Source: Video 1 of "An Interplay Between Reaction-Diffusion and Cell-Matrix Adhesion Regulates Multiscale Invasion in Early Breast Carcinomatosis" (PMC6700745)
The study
The authors combine a three-dimensional culture assay with a computer model to study how human breast cancer cells behave when surrounded by two different matrices: a non-fibrillar, basement-membrane-like one and a fibrillar, collagen-rich one.

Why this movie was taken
It is part of the basic description of the culture assay, with no drug treatment described. MDA-MB-231 cells (a human breast cancer line) were first grown for 48 h on a non-adhesive surface in medium with 4% reconstituted basement membrane (rBM), so that they formed rBM-coated clusters. The clusters were then embedded in type 1 collagen (1 mg/ml in the standard assay) in defined, serum-free medium at 37°C. Single panel, transmitted light (methods say brightfield; a figure legend says phase contrast), with no fluorescent marker; the matrices are not labelled. The methods give one image every 10 min over 24 h; the file has 156 frames, slightly more than that would give, and no clock is printed. Scale bar 200 µm (printed as 0.2 mm).

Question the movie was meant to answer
What do the cells of an rBM-coated cluster do over about a day in type 1 collagen, and do they act together, singly or neither?

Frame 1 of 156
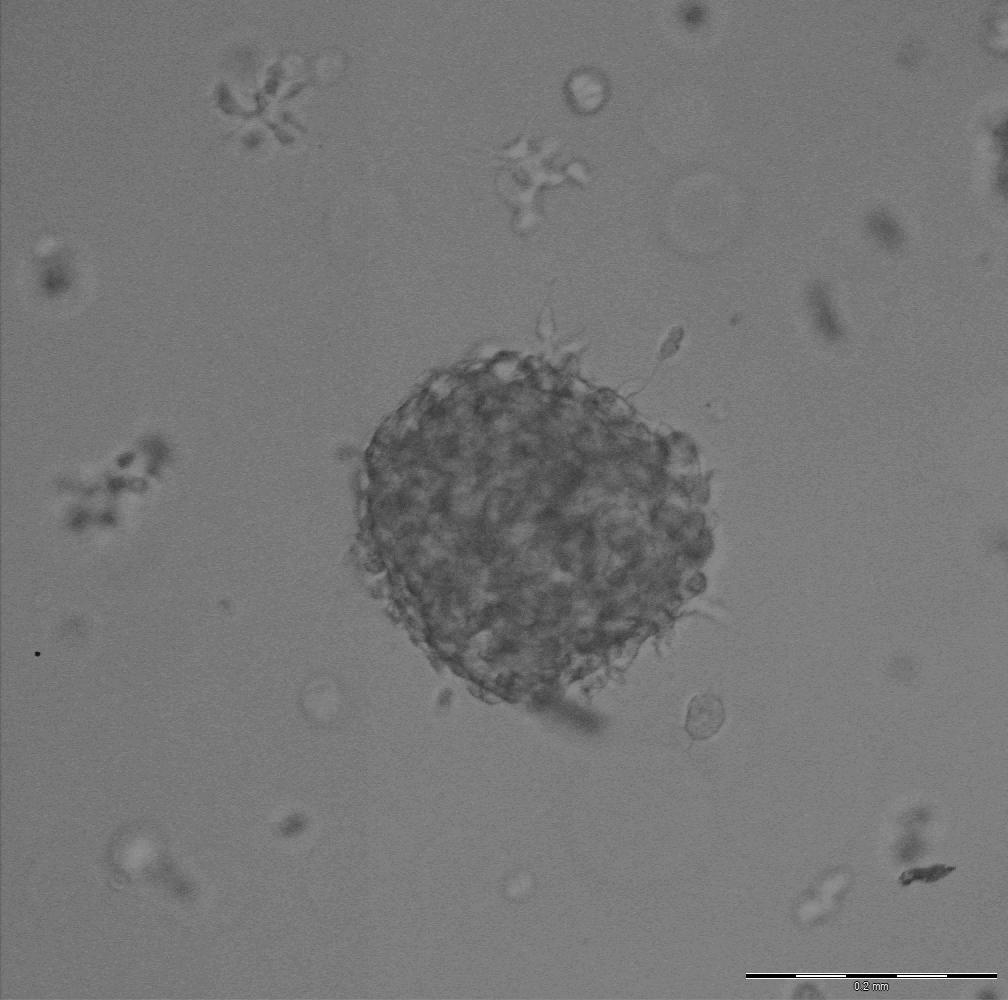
The system is a cluster of MDA-MB-231 cells, a mesenchymal-like breast cancer line known to lack E-cadherin, so its cells hold together weakly and probably rely partly on shared matrix. Two surroundings meet at its surface: a coat of non-fibrillar rBM, rich in laminin and collagen IV, and outside it a gel of type 1 collagen fibrils. Neither matrix can be seen here. In other work, such cells grip collagen through β1 integrins, pull on fibrils with actomyosin, and squeeze through pores or cleave fibrils with membrane-bound proteases such as MT1-MMP. The experiment asks whether the cells cross the coat and enter collagen together, singly or in some mixture.

For now the cluster is compact, about 280 µm across and too thick to resolve its inner cells, with most of its margin smooth. Invasion may already be starting: cells at several points on the rim extend thin, pointed protrusions, and one spindle-shaped cell lies just outside, trailing a long process back toward the cluster. It may have left the cluster or been embedded beside it; a single frame cannot say. Nearby, a rounded single cell bears a fine process, and small groups of cells have branched outlines, so the collagen evidently permits spreading.

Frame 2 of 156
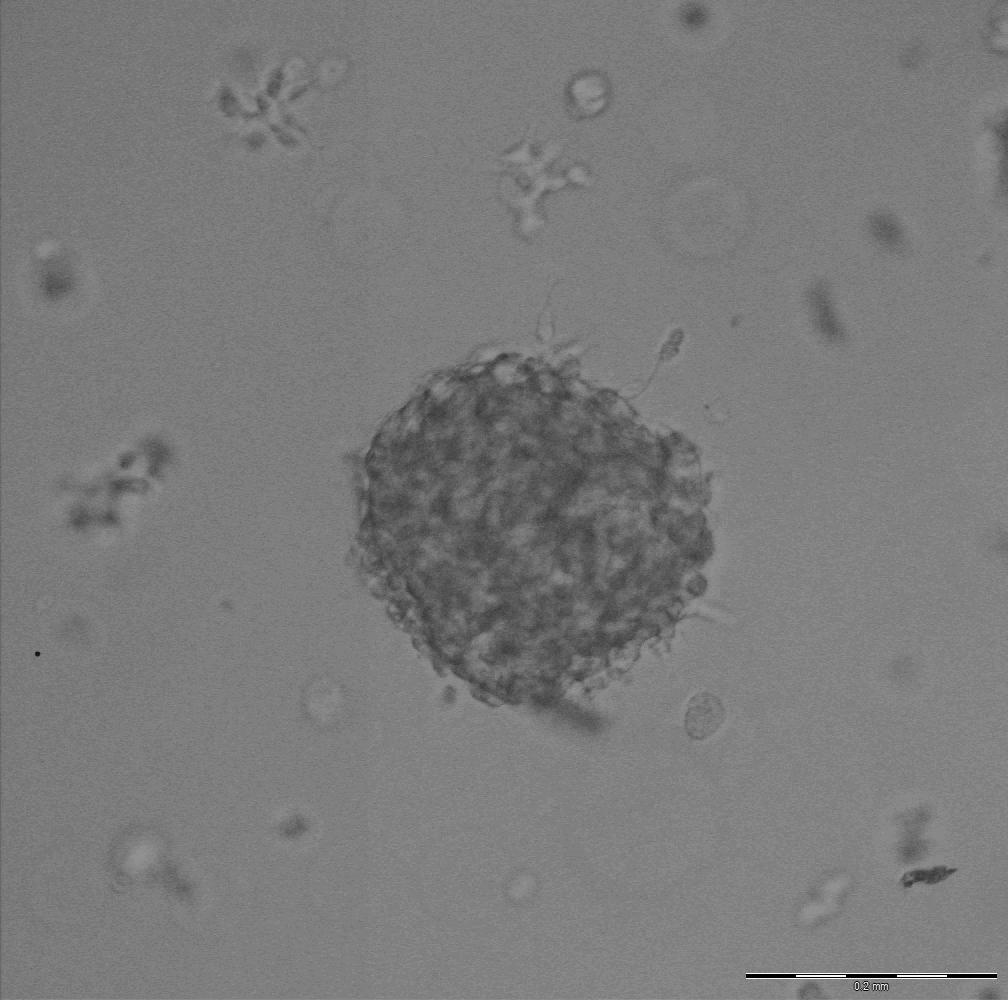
Over this one step, nominally about 10 min, the cells probe the matrix but do not yet invade. The cluster keeps its size and outline, and no rim cell moves its body outward, so any change is in thin processes. At the top of the cluster, the slender process of a protruding cell now shows as a more continuous, curved thread reaching into the collagen, but its tip has hardly advanced, so slightly better focus could explain this. The nearby rounded single cell no longer shows its fine process, which it may have withdrawn, though a process this thin could equally have slipped out of focus. Quick turnover would suit actin-driven protrusions that test fibrils and hold only where integrin adhesions are firm.

The spindle-shaped cell outside stays in place with its long process still reaching the cluster, so this step does not tell us whether it came from there. Nothing yet distinguishes collective from single-cell invasion.

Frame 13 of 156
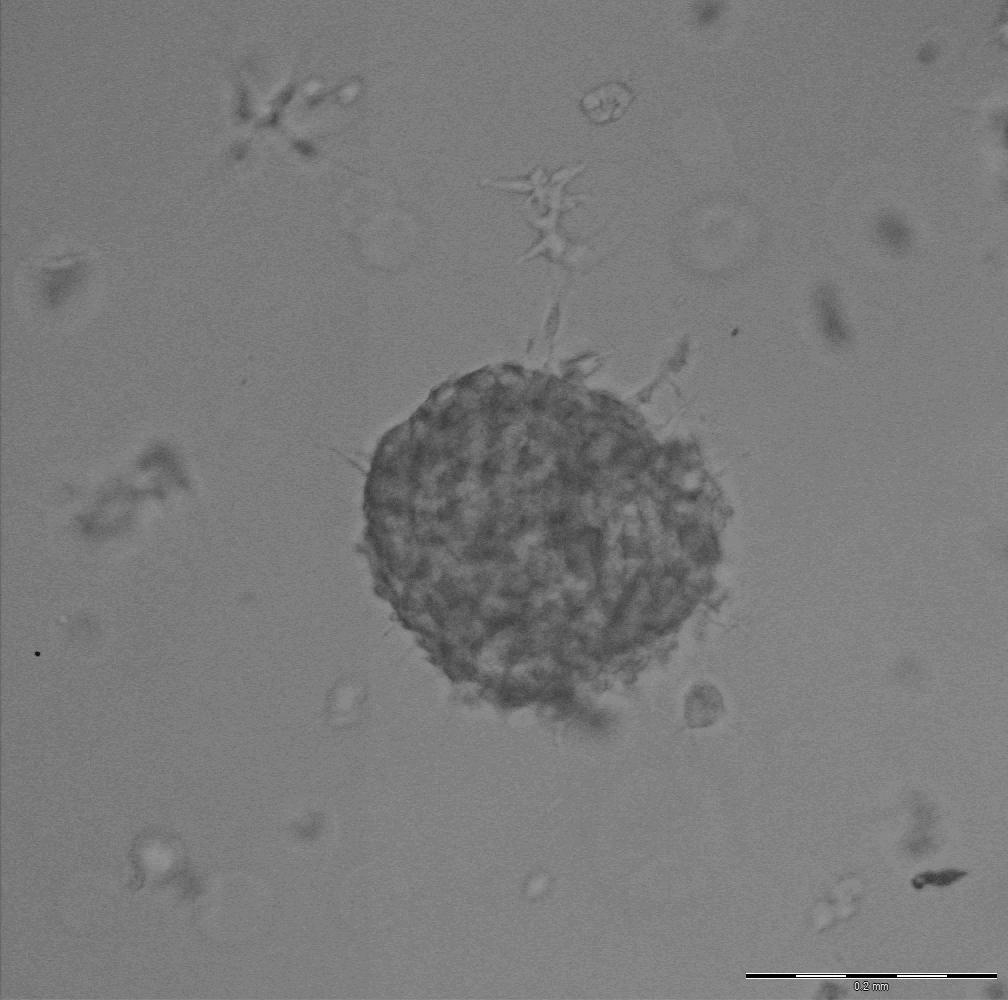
Rim cells are moving from probing to early invasion, at a few separate sites while most of the cluster stays compact. Over nominally just under two hours, the cell at the top has stretched into a spindle and shifted its body outward by about 15 µm, still linked to the rim by a thin tail. Its leading process points toward the small branched group beyond. This suits adhesions on collagen that now hold long enough for actomyosin to pull the body forward.

Beside it, the spindle-shaped cell outside has barely advanced, but the process linking it to the cluster has thickened into a second, branched body near the rim. This is probably a second cell emerging along the first one's track, though swelling of the original process would look similar. New fine processes also appear on both flanks of the cluster, and the small outlying groups lengthen theirs, so the collagen permits spreading widely. No broad front advances; whether these cells will detach or form strands remains open.

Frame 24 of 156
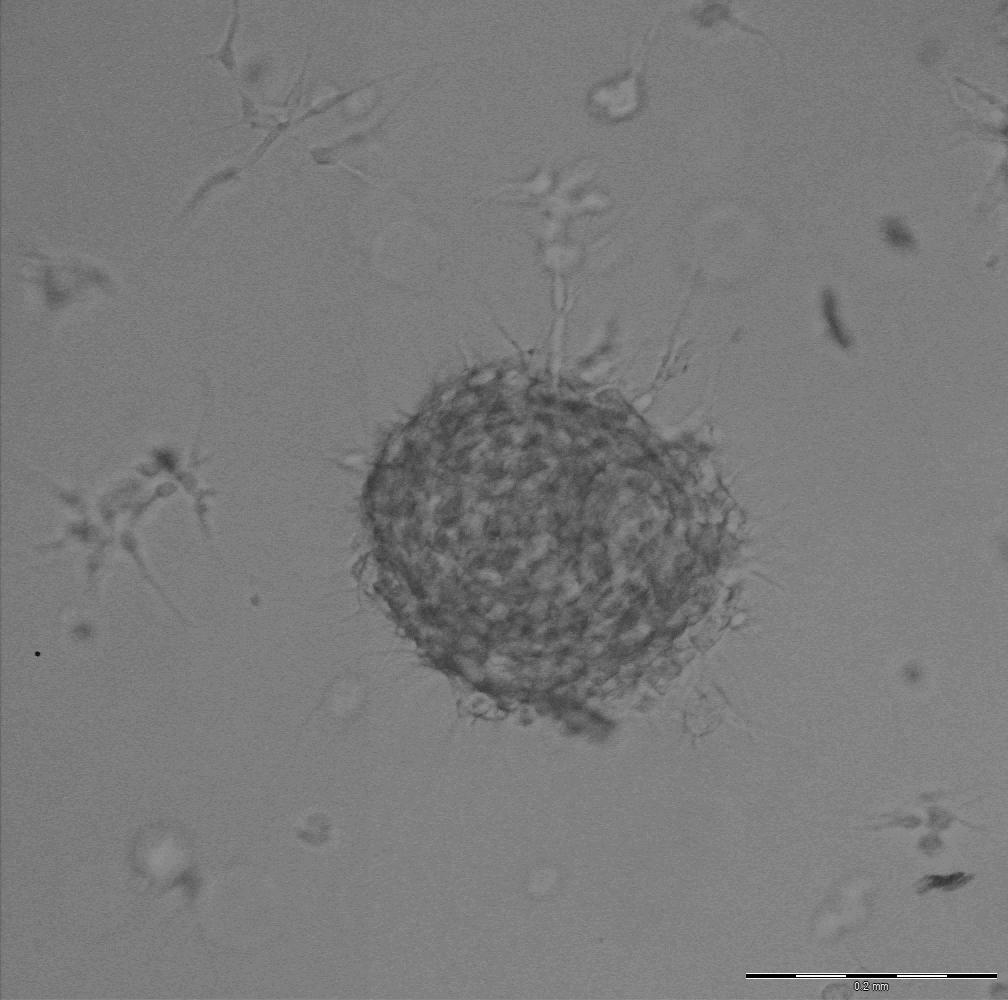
A rim cell and cells already in the gel are linking up across the collagen. Within the first 50 min or so, the spindle cell at the top lengthens until its tip meets the branched outlying group, so an elongated strand now bridges the rim and that group, though arms sent down by the group may contribute. Over the same time a rounded single cell beyond the group puts out a pointed process. Both suit integrin-based adhesion and traction along fibrils.

The focus then shifts abruptly in a single step and shows much more of the rim's activity. At this depth fine processes bristle from nearly the whole margin, individual bodies bulge slightly on the right flank, and beside the strand long processes reach roughly 100 µm into the gel. Many rim cells have therefore probably contacted collagen through or past the rBM coat, but some of these processes may already have existed, so their onset cannot be timed. Outlying cells also appear as long spindles.

Little changes after the shift. The core keeps nearly the same size, no broad front has advanced, and full detachment is not yet clear.

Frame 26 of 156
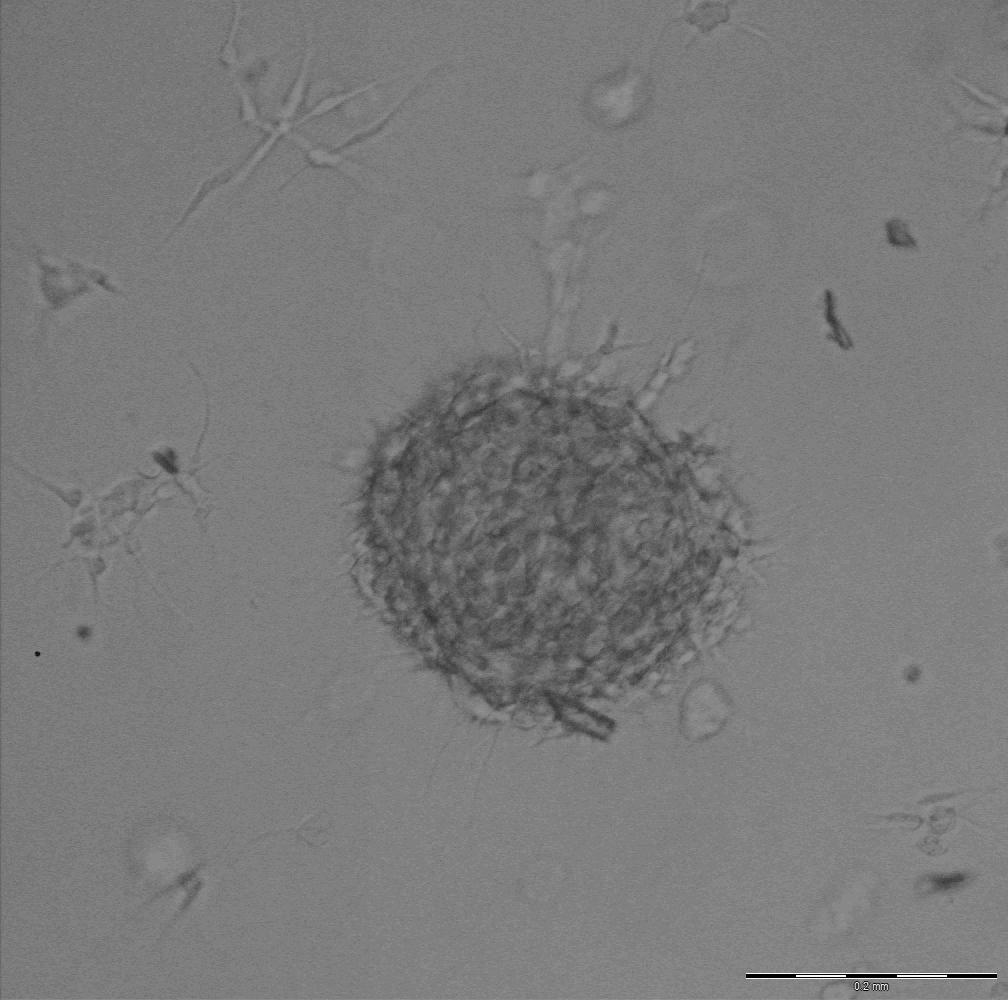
The cluster shows no clear new advance over this nominal 20 min. The focal plane moved through its depth and exposed more of an invasion that was probably already under way: the same margin looks smooth in one plane and bristling in the next. At the present depth, rim cells carry fine processes around nearly the whole margin. Below the cluster, threads reach roughly 70 µm into the gel, and on the upper right flank a stout column about 60 µm long contains what look like body-sized swellings, perhaps two cells in file or one with a thick process. The strand to the branched group persists but has blurred, so it lies at another depth.

A spindle cell, separate from the lower left rim, came into focus and was lost again; its origin is unknown.

Strands and separate cells coexist around the cluster, but nothing yet shows a cell detaching from it.

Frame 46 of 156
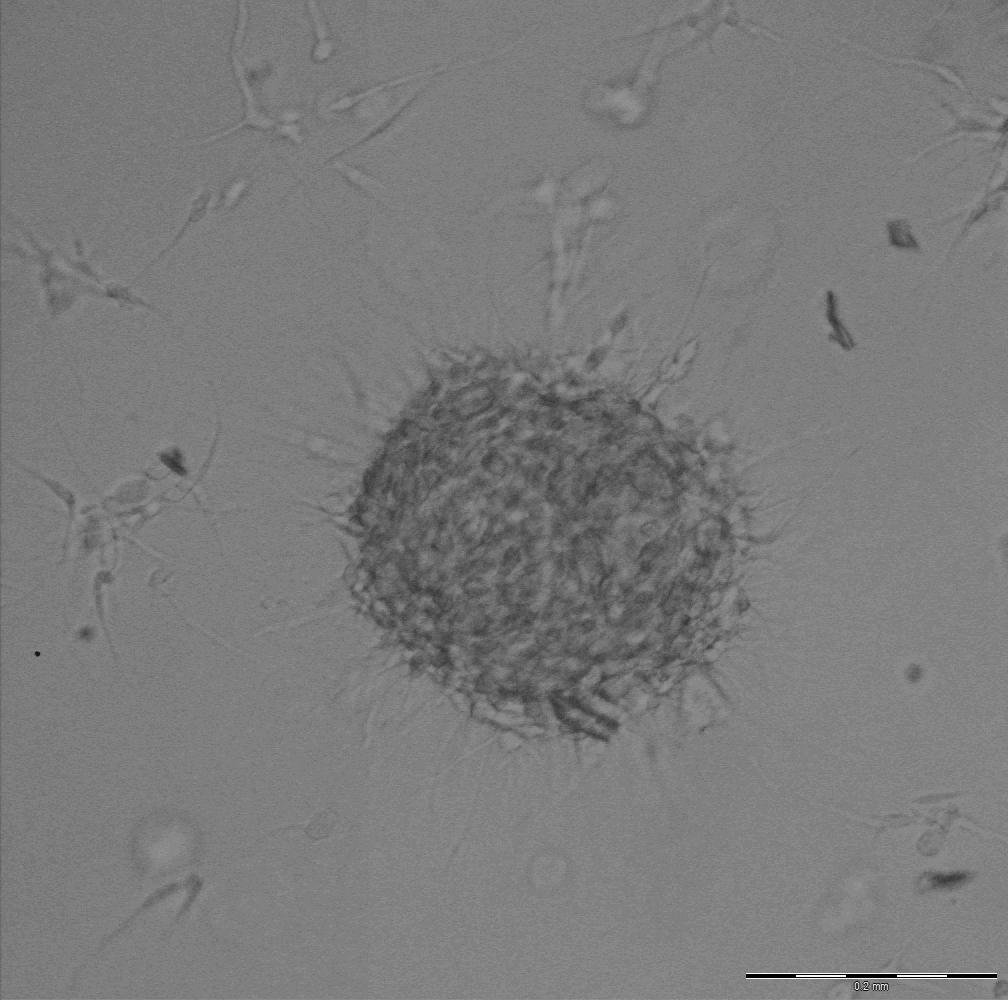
The cluster is now probing the collagen around nearly its whole margin, while the bodies of its cells lag behind. Over nominally just over three hours, rim cells send out longer radial processes, many reaching 50–100 µm on the left and lower flanks. They accumulate gradually, so focus alone is an unlikely cause, though the finest lines could be collagen drawn taut by traction. On the left flank, a body beside the rim becomes a spindle about 20–25 µm farther out. The core widens only slowly, by roughly 10–20 µm, and the column on the upper right scarcely advances; the rBM coat may be slowing body exit, but crowding or the time needed for matrix cleavage would also fit.

Cells already in the gel behave differently. In the branched group at upper left, a lower arm separates into a spindle, later seen as two bodies in file, while other members spread apart. This shows loose cohesion and single-cell movement there; clear detachment from the main cluster remains unproven.

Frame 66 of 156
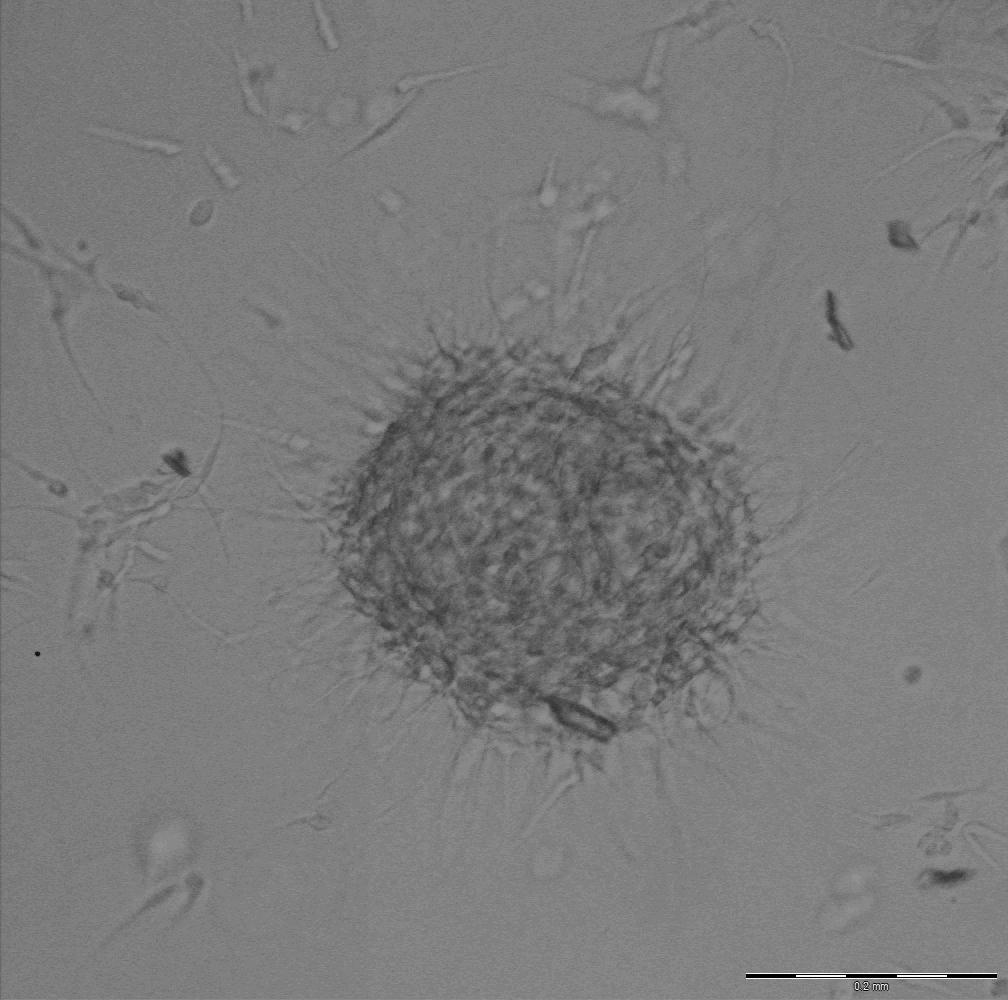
The cluster's outer cells are now beginning to follow their protrusions. Over nominally just over three hours, the core keeps widening slowly, by roughly another 10–15 µm, and its right and lower margins loosen into separately visible cells. Outward traction on collagen, with weak cell-cell adhesion, is a likely cause; flattening of the cluster could add to it. At the lower rim, a spindle with a long leading process slides off the margin by about 25–30 µm, its rear still close to the cluster.

Radial processes grow denser, especially on the upper left, where many run parallel; some of these lines may be collagen aligned by pulling. The pale spindle on the left flank moves about 15–20 µm farther out. Above it, a dark spindle first seen 30–40 µm from the rim can be followed some 85 µm outward, to more than 100 µm from the rim. It travels alone, though I cannot show that it came from inside the cluster.

In the upper-left group, one spindle moves away alone, and a neighbour draws in its process and becomes a smooth oval, as cells often do before dividing. The rim loosens broadly, but motile cells travel individually.

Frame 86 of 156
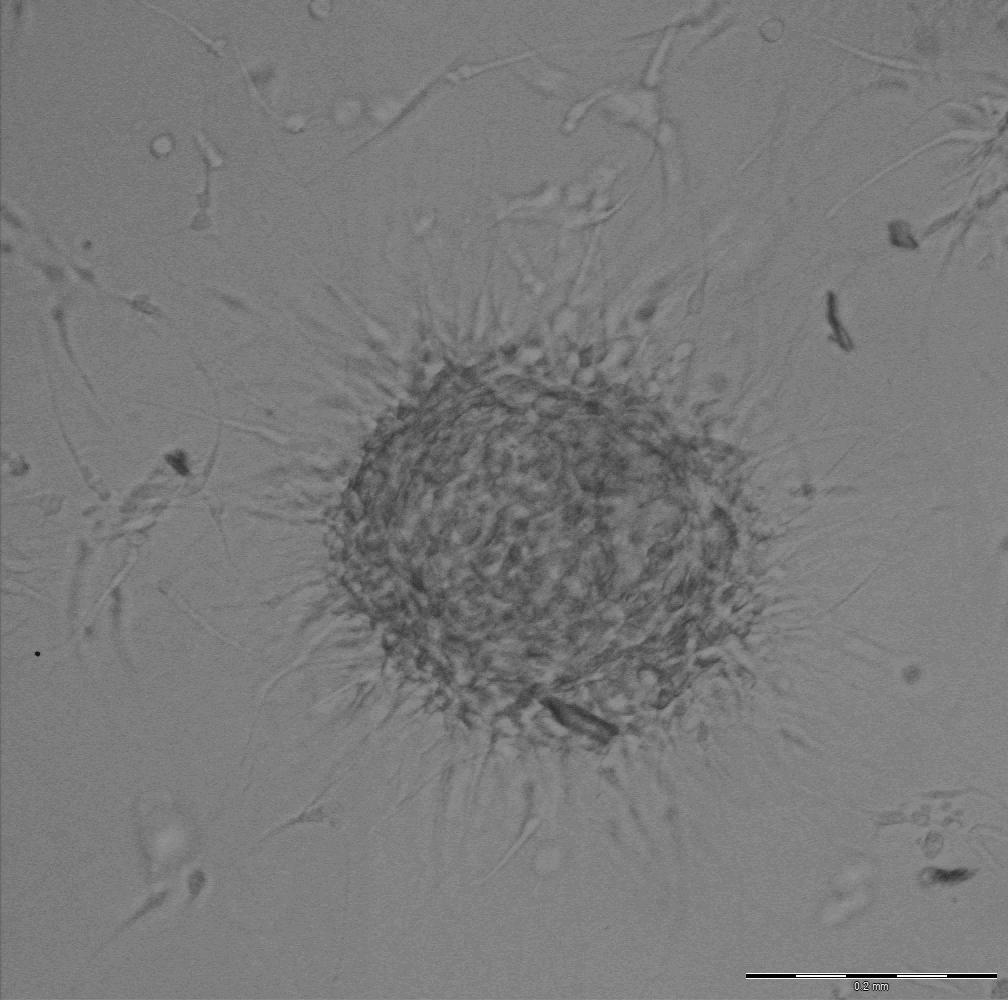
The outermost cells are now leaving the cluster one by one, while its dense core widens by less than 10 µm over a nominal three hours or so. At the upper right, a slender cell slips off the side of the stout column and moves about 40 µm along a long process that was already in place. At the right, a body leaves the rim and slides about 40 µm along its own process, becoming a branched cell beyond the margin. Below, the spindle that left the rim advances roughly another 40 µm. The two left-flank spindles also continue outward, by about 15 and 30 µm, and a dark cell at the upper rim moves about 20 µm. Along the upper margin, a fringe of separate cell bodies fills the bases of the radial processes. Leading processes probably adhere to collagen first and then pull the body after them, while weak cohesion lets neighbours stay behind.

Elsewhere, the group above the cluster sends a long arm toward it. At upper left, the oval cell divides: it pinches into two bodies that stay side by side and begin to respread. In collagen, these cells can divide either rounded or elongated (PMC4872764). A nearby spindle also shortens and stays round, but does not divide, so retraction or dying is likelier there.

